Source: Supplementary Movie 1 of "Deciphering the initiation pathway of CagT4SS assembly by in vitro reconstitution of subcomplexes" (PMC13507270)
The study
The authors purify proteins of the Helicobacter pylori Cag type IV secretion system, a machine that delivers bacterial molecules into host cells. They study the proteins CagX, CagY and CagM alone and mixed, using electron microscopy, hydrogen-deuterium exchange and high-speed atomic force microscopy (HS-AFM), to learn how the machine starts to assemble.

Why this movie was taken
It is part of the basic description of each protein on its own. Recombinant full-length CagX without its signal peptide (H. pylori G27 sequence, made in E. coli) was diluted to 0.05 µM in buffer (20 mM HEPES, 100 mM NaCl, pH 7.2) and placed on bare mica. There are no cells and no fluorescent label. A fine tip in tapping mode scans the surface in liquid; colour shows height, from dark (0 nm) to white (2.3 nm), as in the bar at right. Single panel, labelled "CagX monomer". Continuous scanning, 0.1 s per frame; printed clock 0.00 to 26.20 s. Scale bar 15 nm.

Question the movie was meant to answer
What does a single CagX molecule look like, and does its shape or position change over time?

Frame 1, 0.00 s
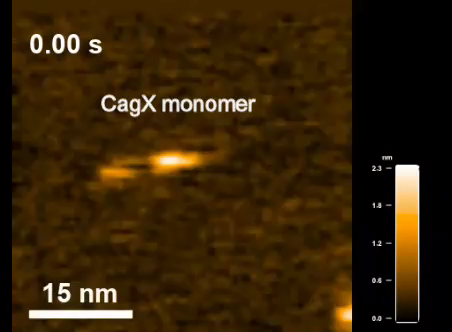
CagX, a VirB9-family protein, is a structural subunit of the Cag type IV secretion system, the envelope-spanning machine through which *H. pylori* delivers CagA into gastric epithelial cells. In the assembled machine it spans two layers: its C-terminal part sits in the outer-membrane cap with CagY, CagT, CagM and Cag3, and its N-terminal part in the periplasmic ring below, with CagY only [PMC7511236; PMC13417560]. The linker between them, about 25 residues, and a 130-residue insertion specific to *H. pylori* are too mobile or disordered to be seen by cryo-EM [PMC13417560]. Here CagX has no membrane, partners or signal peptide, so the film probes what a single chain does by itself on mica, and whether its parts move relative to each other.

At the start, the molecule labelled as the monomer lies extended on the surface as two unequal lobes, their centres about 8 nm apart and the whole spanning roughly 15 nm. The larger lobe stands near the top of the 2.3 nm height scale; the smaller is lower, around 1.5 nm. A faint, low strand between them is probably a flexible linker. The lobes may be the two folded regions, but topography alone cannot assign them, and their elongation along the scan lines may partly reflect motion during scanning. A second particle, cut off at the field's edge, is probably another molecule.

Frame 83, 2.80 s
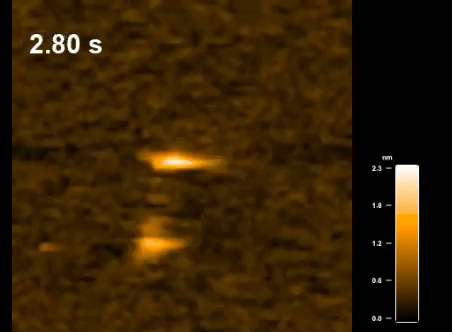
CagX behaves like two folded parts on a flexible tether: one part sticks to the mica while the other searches the space around it. The larger, taller lobe stays within about 1 nm of its starting place. The smaller one ranges over an arc of about 120° around it, changing place in most images: it shows only as faint streaks at 0.60 s, lies out to one side at 1.10 s, and by 2.80 s is about 60° round from there. The distance between their centres varies from about 6 to 14 nm. The strand is clear at 1.10 s, supporting a linker, but at 2.80 s only faint traces cross the gap, as expected if a thin chain moves faster than the scan.

Thermal motion is probably enough to drive this, with weaker surface binding freeing the small lobe; tip pushing may contribute. A passing second molecule remains possible wherever no strand is visible. A short, sharp spot about 22 nm away shows in only some images (1.60, 1.70, 2.20 and faintly 2.80 s) but always in the same place, beyond the small lobe's reach, so it is probably separate material or a sticky site on the mica that is occupied on and off. The particle at the edge comes and goes, probably diffusing.

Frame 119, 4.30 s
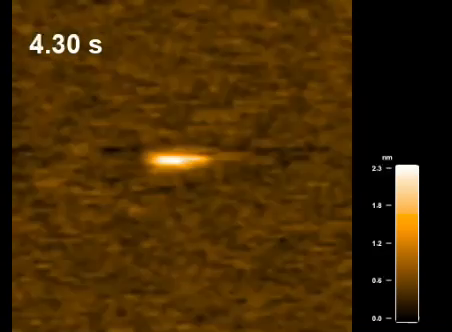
CagX's mobile lobe keeps exploring a zone around the anchored one, switching sites in a few tenths of a second. It holds about 12 nm away to 3.00 s, where it is at its tallest so far; at 3.10 s it breaks into separate streaks on different scan lines, so it moved while a single 0.1 s image was being drawn. It is about 9 nm away at 3.30 s, on the far upper flank at 3.50 and 3.60 s, about 14 nm out at 3.70 s, and back across and only about 6 nm away at 3.80 s. From 4.00 to 4.20 s it draws in along one direction, from about 10 to 6 nm. Returning repeatedly within the same 6–14 nm range favours a tethered part over passing molecules, although the strand is mostly unresolved. Brief pauses probably reflect weak, reversible contacts with mica.

At 4.30 s only the anchored lobe is visible. The other may have lifted into solution, be moving too fast to trace, or have folded against its partner; the greater apparent height cannot decide, because the background also rose. Detachment is not excluded.

The low side spot is missing from most of these images but is back in the same place at 3.20 s, so the site stays put while its visibility flickers.

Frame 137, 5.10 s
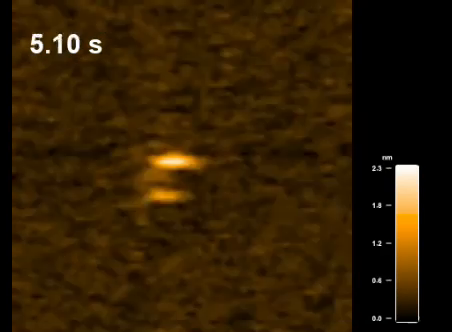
CagX's small lobe is back beside the anchored one, so its absence at 4.30 s was probably a brief excursion off the mica, or motion too fast to trace, rather than detachment. A new molecule landing there is less likely but not excluded.

It rarely holds the surface for more than one 0.1 s image. At 4.40 s it appears only as a low, diffuse patch about 11 nm out; at 4.50 s it is compact again, about 13 nm out and some 65° farther round; at 4.60 s it lies almost against the anchored lobe on another flank; and at 4.70 s it is lost. It returns faintly at 4.80 s, becomes taller but ragged at 4.90 s, swings about 55° round at 5.00 s and is back near its 4.90 s place at 5.10 s. It therefore revisits a site after leaving it, rather than keeping one grip.

The lobes are now only about 5 nm apart, less than half as far as at 4.40 s, while the anchor has hardly moved. Low material bridging them at 5.10 s is probably slack linker, suggesting that the tether bends freely and sets a maximum reach rather than a fixed spacing.

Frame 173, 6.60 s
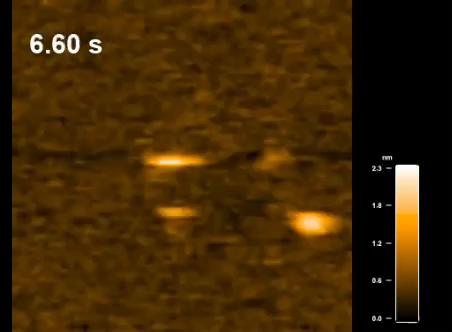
The tethered CagX keeps searching from its fixed lobe while a second, probably similar molecule slides in beside it. The small lobe was untraceable at 5.30 s, then a low patch more than twice as far from the anchor at 5.60 to 5.80 s. From 6.00 to 6.20 s a thin, low feature lies about 8 nm to the other side of the anchor in three successive images and joins it, so it is probably the small lobe or linker held there briefly. By 6.40 s the small lobe holds the mica on its usual flank, and at 6.60 s it is about one and a half times as far out as at 5.10 s.

The newcomer first shows at the field's edge at 5.70 s, is smeared by motion at 6.30 s, and is compact by 6.60 s. A faint patch lies 11 to 18 nm beyond its tall lobe at 6.20, 6.30 and 6.60 s, suggesting the same tall-plus-low architecture, though no linker is resolved. Its tall lobe moves, so firm anchoring probably depends on the local mica contact rather than being a fixed property of that lobe. The two molecules remain apart, with no sign of binding. Another particle passed through and was gone by 6.00 s.

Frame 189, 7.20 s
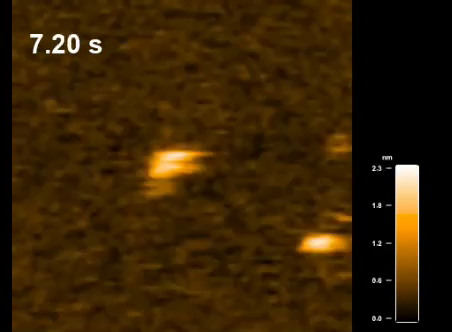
CagX's small lobe alternates between holding the mica and sudden jumps, which fits a loose tether whose movement is limited by surface contact. It keeps the same contact from 6.60 to 6.90 s, one of its longer holds, though it becomes fainter. By 7.10 s it has let go and reached about one and a half times as far out; only 0.1 s later that outer position is empty and low material lies against the anchor. The anchored lobe also looks broader and split between scan lines at 7.20 s, so the small lobe has probably swung in against it, or the anchor rocked while being scanned. One image cannot show whether this is a real contact between the lobes.

The neighbour moves as a whole, broad and smeared at 6.70 s, then drifting to the field's edge without touching the first CagX. Its faint companion patch is missing at 6.70 and 6.90 s and back at 7.00 to 7.20 s, roughly 14 nm from the tall lobe. That is about as far as CagX's own small lobe reaches, so the neighbour may well be a second two-lobed molecule, but no linker joins its parts. The sharp streak at 7.00 and 7.10 s is at the same outlying spot seen several times before, not a new particle.

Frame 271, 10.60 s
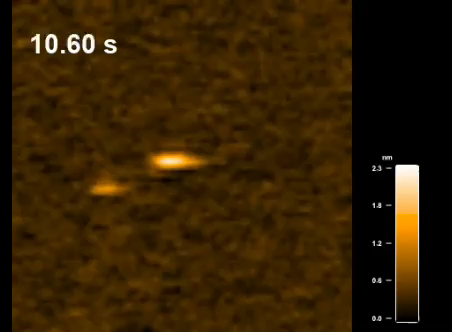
CagX's small lobe leaves the anchor and searches widely, mostly on one side but with excursions past it. The anchor is compact again by 7.80 s in its usual place, so the broadening at 7.20 s was a brief overlap or rocking, not lasting lobe-lobe binding. Ragged streaks at 7.80 s, 14 nm or more from the anchor, may be the small lobe near full reach, though without a visible strand a passing particle is possible. It is untraceable at 8.40 s; at 8.90 s broken, low material runs outward from the anchor, supporting a flexible linker.

From 9.60 s the lobe often returns to the same side, but it does not stay: it varies between about 8 and 15 nm out, fades at 10.10 s, swings some 70° around to the flank above the anchor at 10.20 and 10.30 s, and is back by 10.40 s. At 10.60 s it lies about 10 nm out. This looks like repeated brief contacts with the mica, while the anchor's hold is stable.

The neighbour drifts away along the field's edge and is out of view by 8.90 s; a particle shows at the edge again only from 9.90 to 10.10 s. With no neighbour within reach the small lobe still moves, so that motion needs no partner.

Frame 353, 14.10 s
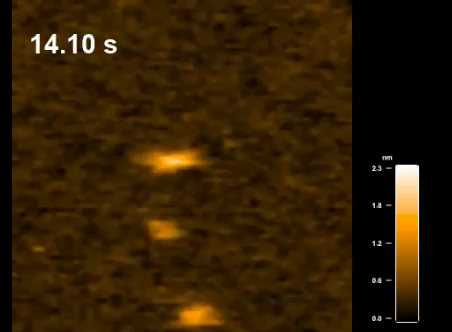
CagX's small lobe pivots around its fixed partner, ending about 60° around it between 10.60 and 14.10 s, but by irregular searching with some real pauses rather than a steady sweep. From 11.50 to 11.90 s it stays only about 6 nm out in five successive images, so it can also hold the mica with its tether slack; by 12.20 s it is about 13 nm out and back near its starting direction. Low material between the lobes at 11.20 s, and reaching inward from the small lobe at 12.40 s, is probably a partly resolved linker.

The steadiest hold runs from 13.40 to 13.70 s, about 11 nm out. At 13.80 s that site empties and the anchored lobe becomes broad and slanted, so the small lobe has probably been drawn in against it; by 14.00 s it is back at the same place. This return to one spot fits a tethered part re-using a favourable contact, and shows that meeting the anchor does not trap it.

A thin, sharp streak on the far side of the anchor at 12.90 s could be a jump caught in the scan or a passing particle. The anchor holds throughout. A separate particle, probably another molecule, stands at the field's edge at 13.90 and 14.10 s, about twice as far out as the small lobe, with no sign of binding.

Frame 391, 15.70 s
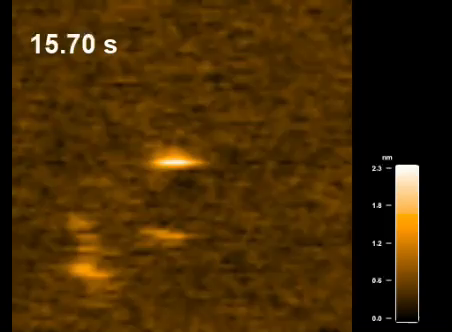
A second particle, probably another CagX, enters the space the tethered lobe searches, lingers, and moves to one side without forming a lasting complex. At 14.30 s it is tall and compact about 20 nm from the anchor, while the small lobe is untraceable. By 14.50 s a tall feature lies only about 12 nm out, and it stays 12 to 15 nm away until 15.30 s, so the visitor has probably gripped the mica near the limit of the small lobe's reach. Meanwhile a lower patch keeps reappearing 5 to 8 nm from the anchor, probably the original small lobe on a slack tether, and a third patch flits about on the far side, perhaps the visitor's own mobile part. Two two-lobed molecules would explain this count, but no continuous strands show which part belongs to which.

By 15.40 s streaks lie off to one side, and from 15.50 s a patch is held about 20 nm out there, consistent with the visitor letting go and gripping again. At 15.70 s two patches there are joined by broken, low material, tentatively reviving the idea that neighbours are also two lobes on a linker, though one particle moving during the scan could look similar.

A low lobe is again near the 14.10 s site, probably the original small lobe returning within its tether's reach. The anchor never shifted, so this crowding did not loosen its grip on mica.

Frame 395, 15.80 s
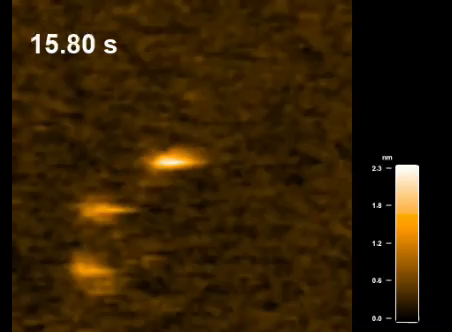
CagX's small lobe lets go of the mica within a single 0.1 s step while the anchored lobe keeps its place, another case of weak contact on one side of the tether and firm contact on the other. The site it held at 15.70 s is empty, and a compact lobe now lies about 50° around the anchor and about one-fifth farther out.

That could be the small lobe after a jump, since the distance is within the range seen before. It could equally be the visitor's upper patch, which lay nearby at 15.70 s and may have shifted inward and gripped the surface, leaving the small lobe untraceable. No strand connects the new lobe to either molecule.

The visitor's lower patch barely moves, so at least part of that particle is briefly held. The broken material above it is no longer seen, which leaves my two-lobes-on-a-linker reading of the visitor unconfirmed: it may have been a fast linker or just a moving lobe.

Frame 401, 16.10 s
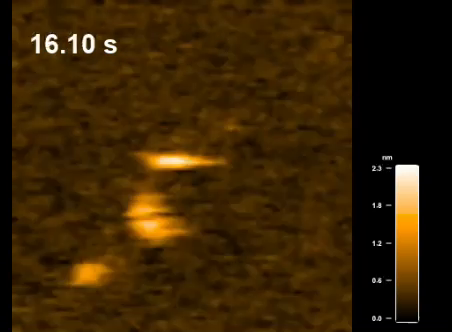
Two mobile parts now seem to be searching at once between two firmer footholds, CagX's anchored lobe and the visitor's lower patch. The compact lobe seen at 15.80 s frays into faint streaks by 15.90 s. At 16.00 s streaks appear in two separate zones, one near that lost site and one nearer the visitor's held patch, so probably two parts are loose and moving faster than the scan. This makes the visitor more likely to be a second two-lobed CagX with one end stuck, though no continuous linker confirms it.

By 16.10 s a tall double feature lies about two-thirds as far from the anchor as the 15.80 s lobe did. It may be the small lobes of both molecules meeting side by side, which would explain its size and the emptied streak zones. One lobe shifting mid-scan could also produce the split, so this is not yet evidence of binding. Neither foothold has moved appreciably.

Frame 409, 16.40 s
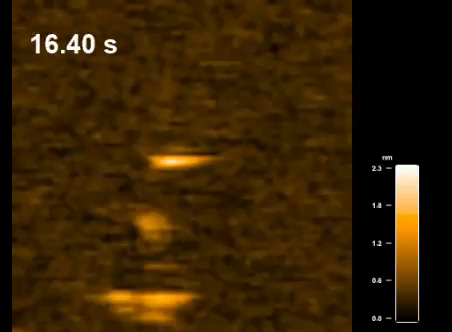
CagX's anchored lobe keeps its grip while the visitor loses its foothold, and the side-by-side meeting suggested at 16.10 s does not last. By 16.20 s the tall double feature is gone. In its place, low material lies against the anchor and a separate streak sits about half as far out. CagX's small lobe has probably swung inward on a slack tether, with part of the linker perhaps caught in the scan, and the visitor's loose part may be moving too fast to trace. This argues against stable binding between the two.

By 16.40 s a single, lower lobe is back near the double feature's site, most simply CagX's small lobe pausing on mica again. The visitor's patch, still in place at 16.20 s, has emptied. A broad, ragged feature now lies about twice as far from the anchor as that lobe, probably the visitor sliding away, perhaps with both parts close together. The faint streak between them could be a moving part or linker, so it does not show that the molecules are connected.

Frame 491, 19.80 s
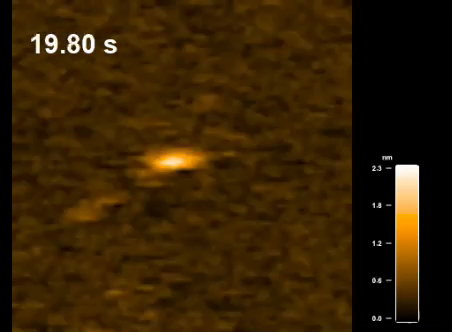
CagX's small lobe makes a last, ambiguous encounter with the visitor and then searches on alone, so its movement does not need a neighbour. The visitor is still at the field's edge, about 21 nm from the anchor, at 16.60 s. At 16.80 s the anchored lobe is broad and slanted, with no small lobe elsewhere, so the small lobe has probably folded against it. One image later, at 16.90 s, a broken chain of patches runs from the anchor to a compact patch about 20 nm away. This is longer than CagX alone has reached, so it is probably the small lobe or its linker lined up with the returning visitor, or either of them moving during the scan. It does not last: only a faint streak remains near the far end at 17.00 s and nothing by 17.60 s, so there is still no stable complex.

The small lobe then moves in and out irregularly: about 10 nm out at 17.00 s, 12 to 14 nm by 17.60 s, about 10 nm at 18.70 s, then 14 to 16 nm at 19.20 s. It ends about 40° farther around the anchor than at 16.40 s.

At 18.10 s, low material spreads from near the anchor to a separate outer streak; the lobe probably moved during the scan, with linker perhaps partly traced. At 19.80 s a low, ragged feature slants toward the anchor, suggesting an extended linker, though the strand is incomplete. The anchor keeps its hold throughout.

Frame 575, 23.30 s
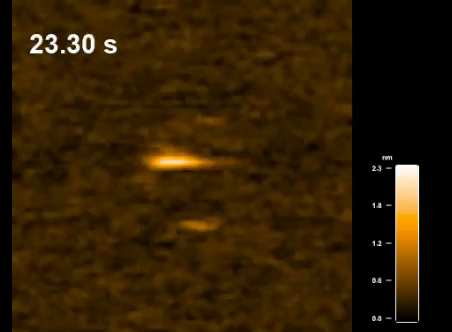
CagX's small lobe searches a wide arc while its partner stays anchored, and the tether probably shows more of its path than usual. At 20.30 and 20.40 s the lobe has swung about 120° to the opposite flank at nearly the same distance as at 19.80 s, and holds there compactly. At 20.50 s stepped, low material runs from the anchor down that flank, and by 20.60 s the lobe is back on the first side, some 130° away, so it crosses under the anchor within 0.2 s, probably by slackening and re-extending its tether. It is only about 7 nm out at 21.00 s, then moves outward again by 21.60 s. At 22.20 s two patches lie at similar distances from the anchor. One lobe caught twice as it moved during the scan could explain both, but so could a second particle.

At 22.70 s broken, low steps run from near the anchor toward a lobe close to its 20.40 s distance. This is probably a stretched linker, although the lobe moving between scan lines could draw similar steps. By 23.30 s the lobe is about one-quarter closer and the steps are gone.

The short streaks farther away at 20.40 and 22.70 s are at the fixed outlying spot seen since the start, so they are not new visitors. The sharp streak above the anchor at 21.00 s falls where one appeared at 12.90 s, so it too is probably tied to a spot on the mica.

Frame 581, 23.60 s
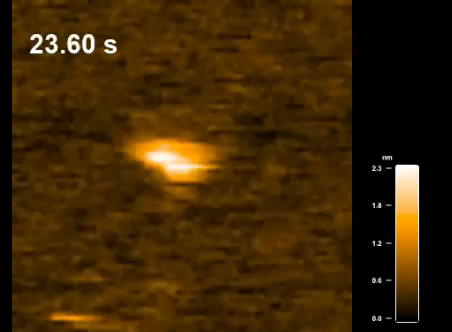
CagX's small lobe appears to be drawn in towards its anchored partner over three tenths of a second, ending with the two probably pressed together. By 23.40 s it has swung about 40° around the anchor at nearly the same distance, lower and more diffuse, as if its hold on mica were loosening. At 23.50 s only a thin streak remains, about two-thirds as far out, with low material reaching from it to the anchor, probably slack linker or the lobe caught in motion.

By 23.60 s the anchored lobe's footprint is about four times larger, with two offset tall peaks, and no small lobe is visible elsewhere. This resembles 7.20 s, but it is the largest footprint so far, favouring added protein over rocking alone. The abrupt offset between scan lines still suggests movement during the image. A passing molecule may also have landed there, since a streak lies at the field's edge at 23.60 s; the sharp streak at 23.40 s is only the recurring outlying spot. One image cannot show lasting lobe-lobe binding.

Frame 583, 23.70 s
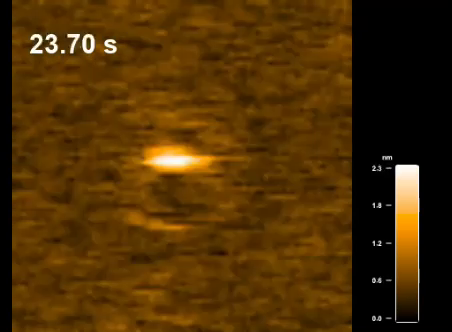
CagX's two lobes probably come apart again within 0.1 s, so the close meeting suggested at 23.60 s was at most a brief touch, not lasting lobe-lobe binding. The broad, double-peaked footprint shrinks to a single tall lobe in the usual place, and low, broken streaks now lie about 10 nm away. These are most simply the small lobe flung back out on its tether and still moving faster than the scan, since they appear on only a few scan lines and no strand joins them to the anchor. A passing particle could leave similar streaks, and if a visitor caused the broad footprint, this could equally be that molecule leaving.

The anchored lobe does not return fully to its former size: its footprint is about half that at 23.60 s but still about twice that at 23.50 s. Some protein, perhaps linker or part of a visitor, may have stayed beside it, or the tip may have picked something up. Either way, its hold on mica survived. The thin tail beside it could be linker or scan smear.

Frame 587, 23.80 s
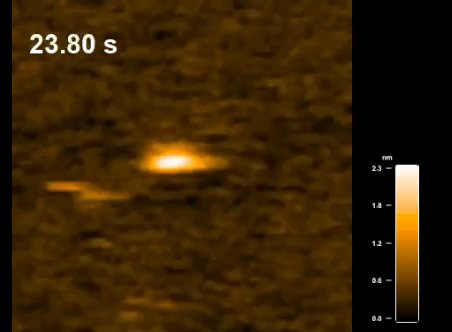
CagX's small lobe probably keeps swinging on its tether after the brief meeting with the anchor, without yet regaining a firm hold on the mica. Within 0.1 s its earlier site empties, and a thin, low feature appears roughly 60° around the anchor and nearly half again as far out. This feature is split into two offset streaks on neighbouring scan lines, as expected if the lobe shifted while it was being traced. The large step suggests a linker going from partly slack to more extended, driven by thermal motion, perhaps with some push from the tip. No strand crosses the gap, so a passing particle could look the same. The fainter patches farther out are too weak to assign.

The anchored lobe stays in place and is still about twice as large in outline as before 23.60 s, so the change in it outlasts the brief meeting. Its low shoulder persists on the side facing away from the new streaks, so the tail at 23.70 s was more likely scan smear or part of that lobe than linker leading to the small lobe.

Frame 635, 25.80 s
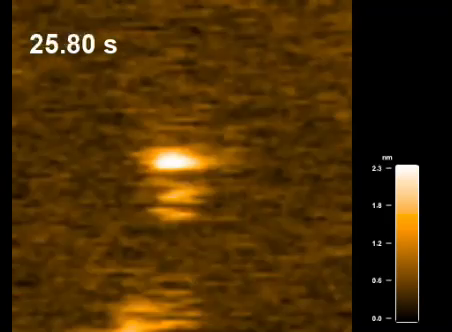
CagX shows its tether more directly here than at most earlier moments: at 24.50 s a continuous, curved low strand runs from the anchored lobe toward broken streaks on the opposite flank. A bent path like this is what a flexible linker should look like when it adsorbs long enough to be traced, although a lobe sweeping through the scan could contribute. At 25.20 s the small lobe sits only about half as far out, joined to the anchor by a short, thick bridge, probably slack linker gathered between them.

From 24.10 to 24.30 s the small lobe visits the flank above the anchor, where it rarely goes, and it is about equally far out there and at 24.80 s on the other side, suggesting a similar limit to its reach in each direction. By 25.50 s it scatters into separate streaks, and at 25.80 s split features remain close to the anchor, so it is probably loose again, with linker perhaps included. The anchor never leaves its site. Its outline is mostly one and a half to two times that before 23.60 s, but returns to the old size at 24.20 s, so a lasting tip change is unlikely to be the whole cause.

Faint material shows repeatedly at the field's edge, 20 nm or more away, from about 24.00 s and is plain at 25.80 s. It lies well beyond that reach and is probably another molecule.

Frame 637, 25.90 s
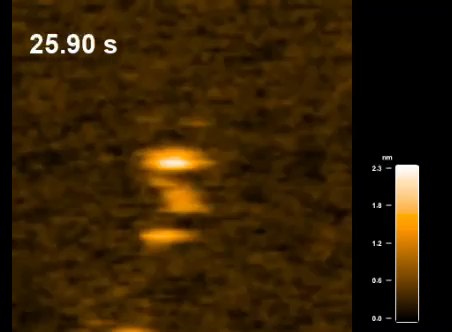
CagX's small lobe is probably still loose and moved during this single scan, so it may have been traced twice on its tether. The split features of 25.80 s give way to a broader patch close to the anchored lobe and a separate thin streak about twice as far out. The patch ends abruptly on the side facing the streak, as expected if the lobe left or arrived between scan lines. Low, slanting material extends from the patch toward the anchor, probably slack linker, though the lobe sweeping through could draw the same shape.

Both features lie on the same flank and no strand joins them, so the outer streak could instead be a passing particle. The molecule at the field's edge shows much less of itself than 0.1 s ago and has probably slid outward, with no sign of binding. The anchor holds its place; its lower apparent height means little because the background also fell.

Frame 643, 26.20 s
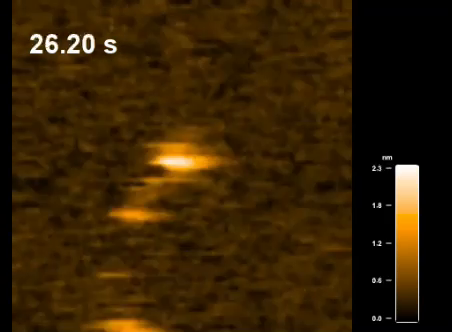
CagX ends the movie still as a firmly held lobe with a mobile partner on a flexible tether, and the tether is again partly visible. At 26.00 s low material leaves the anchor, bends sharply and runs to a patch on the other side, as a slack linker might, although a lobe moving between scan lines could draw the same path. The outer streak of 25.90 s has gone, so it was either a momentary position of the small lobe or a passing particle.

By 26.10 s the small lobe is probably the low, diffuse patch about 50° around the anchor. At 26.20 s it lies in nearly the same direction, about one and a half times as far out and more distinct, with broken, slanting material leading back to the anchor, consistent with the linker extending.

The brief, sharp streak on the far side of the anchor at 26.10 s falls in the same place as those at 12.90 and 21.00 s, so it is probably a spot on the mica that shows only now and then rather than a chance visitor. The edge molecule shows more of itself again but stays apart. Over 26 s, the anchor's stable hold, the partner's repeated returns and its near-absence beyond about 16 nm favour one flexible two-lobed monomer.

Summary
CagX, a subunit of the Cag secretion machine, here lies alone on mica and behaves like two folded parts joined by a flexible tether. At 0.00 s it is extended, with a tall lobe and a lower one about 8 nm apart. The tall lobe stays within about 1 nm of its site for 26 s, while the small lobe swings around it, usually changing place from one 0.1 s image to the next. It holds still only briefly, for instance at 6.40–6.90, 11.50–11.90 (tether slack) and 13.40–13.70 s, crosses to the opposite flank at 20.30 s and back by 20.60 s, and by 26.20 s lies nearly 10 nm away. It probably touches the anchor briefly at 7.20, 13.80, 16.80 and 23.60 s; from 23.60 s the anchored lobe mostly looks broader, for reasons the film does not settle. Thermal motion probably drives this, perhaps with some push from the tip. Other particles, probably CagX too, come near at about 5.70–8.80 and 13.90–17.00 s and leave no lasting complex; another stays at the field's edge from about 24 s.

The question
The movie answers this partly. Shape and position clearly change: the overall arrangement goes from extended (0.00 s) to compact (23.60 s) and extended again (26.20 s), while the molecule as a whole stays put because one lobe is anchored. The two-lobed appearance is well supported by 0.00, 1.10 and 26.20 s and by the small lobe's repeated returns. The tether is less certain as an object: 1.10 and 24.50 s show it best, but it is usually incomplete or unseen. Fast motion, merging lobes and visitors (16.10, 16.90 s) break the tracking, and in about one in six images without visitors no small lobe is found. Two fixed spots on the mica that show now and then (about 22 nm away throughout, and 8 nm away at 12.90, 21.00 and 26.10 s) can be mistaken for passing particles. The images cannot identify the domains or prove that the two lobes are one chain; "monomer" rests on the authors' label.

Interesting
First, the lobes hold mica very differently: one throughout, the other rarely for more than a few tenths of a second. The small lobe also keeps mostly to one half of the circle around the anchor, so the tether may leave the anchor from one face, or the surface or scan may favour that side. They may differ in surface charge or exposed flexible segments. The asymmetry is clear, its cause a guess. The study's CagM film on bare mica also shows a fixed tall lobe with restless low material, so this pattern is not special to CagX. Imaging single-domain constructs or a tagged end, at varied salt, scan direction and surface charge, would test it.

Second, the small lobe has a clear limit. Away from visitors it lies about 10 nm out on average, mostly between 5 and 15 nm, and is almost never found between 17 and 22 nm, as expected for a tether. In the assembled machine a linker of about 25 residues joins CagX's two domains and is not resolved, nor is a 130-residue insertion [PMC13417560]. Other HS-AFM work on disordered chains predicts about 6 nm for 25 residues on mica [PMC9776203], so the lobes' own size, stretching, or other flexible segments must add to the reach. I am fairly confident of the limit, not of which segment sets it or of its role in spanning layers. Shortened or stiffened linkers, or removing the insertion, should change it; effects on assembly could then be measured.

Third, encounters between lobes or with neighbours leave no lasting complex (7.20, 16.10, 16.90, 23.60 s). CagX may self-associate weakly and need CagY or CagM to be stabilised. Confidence is low, because mica may hide binding surfaces. Mass photometry across concentrations, and adding partners during imaging, would test it.

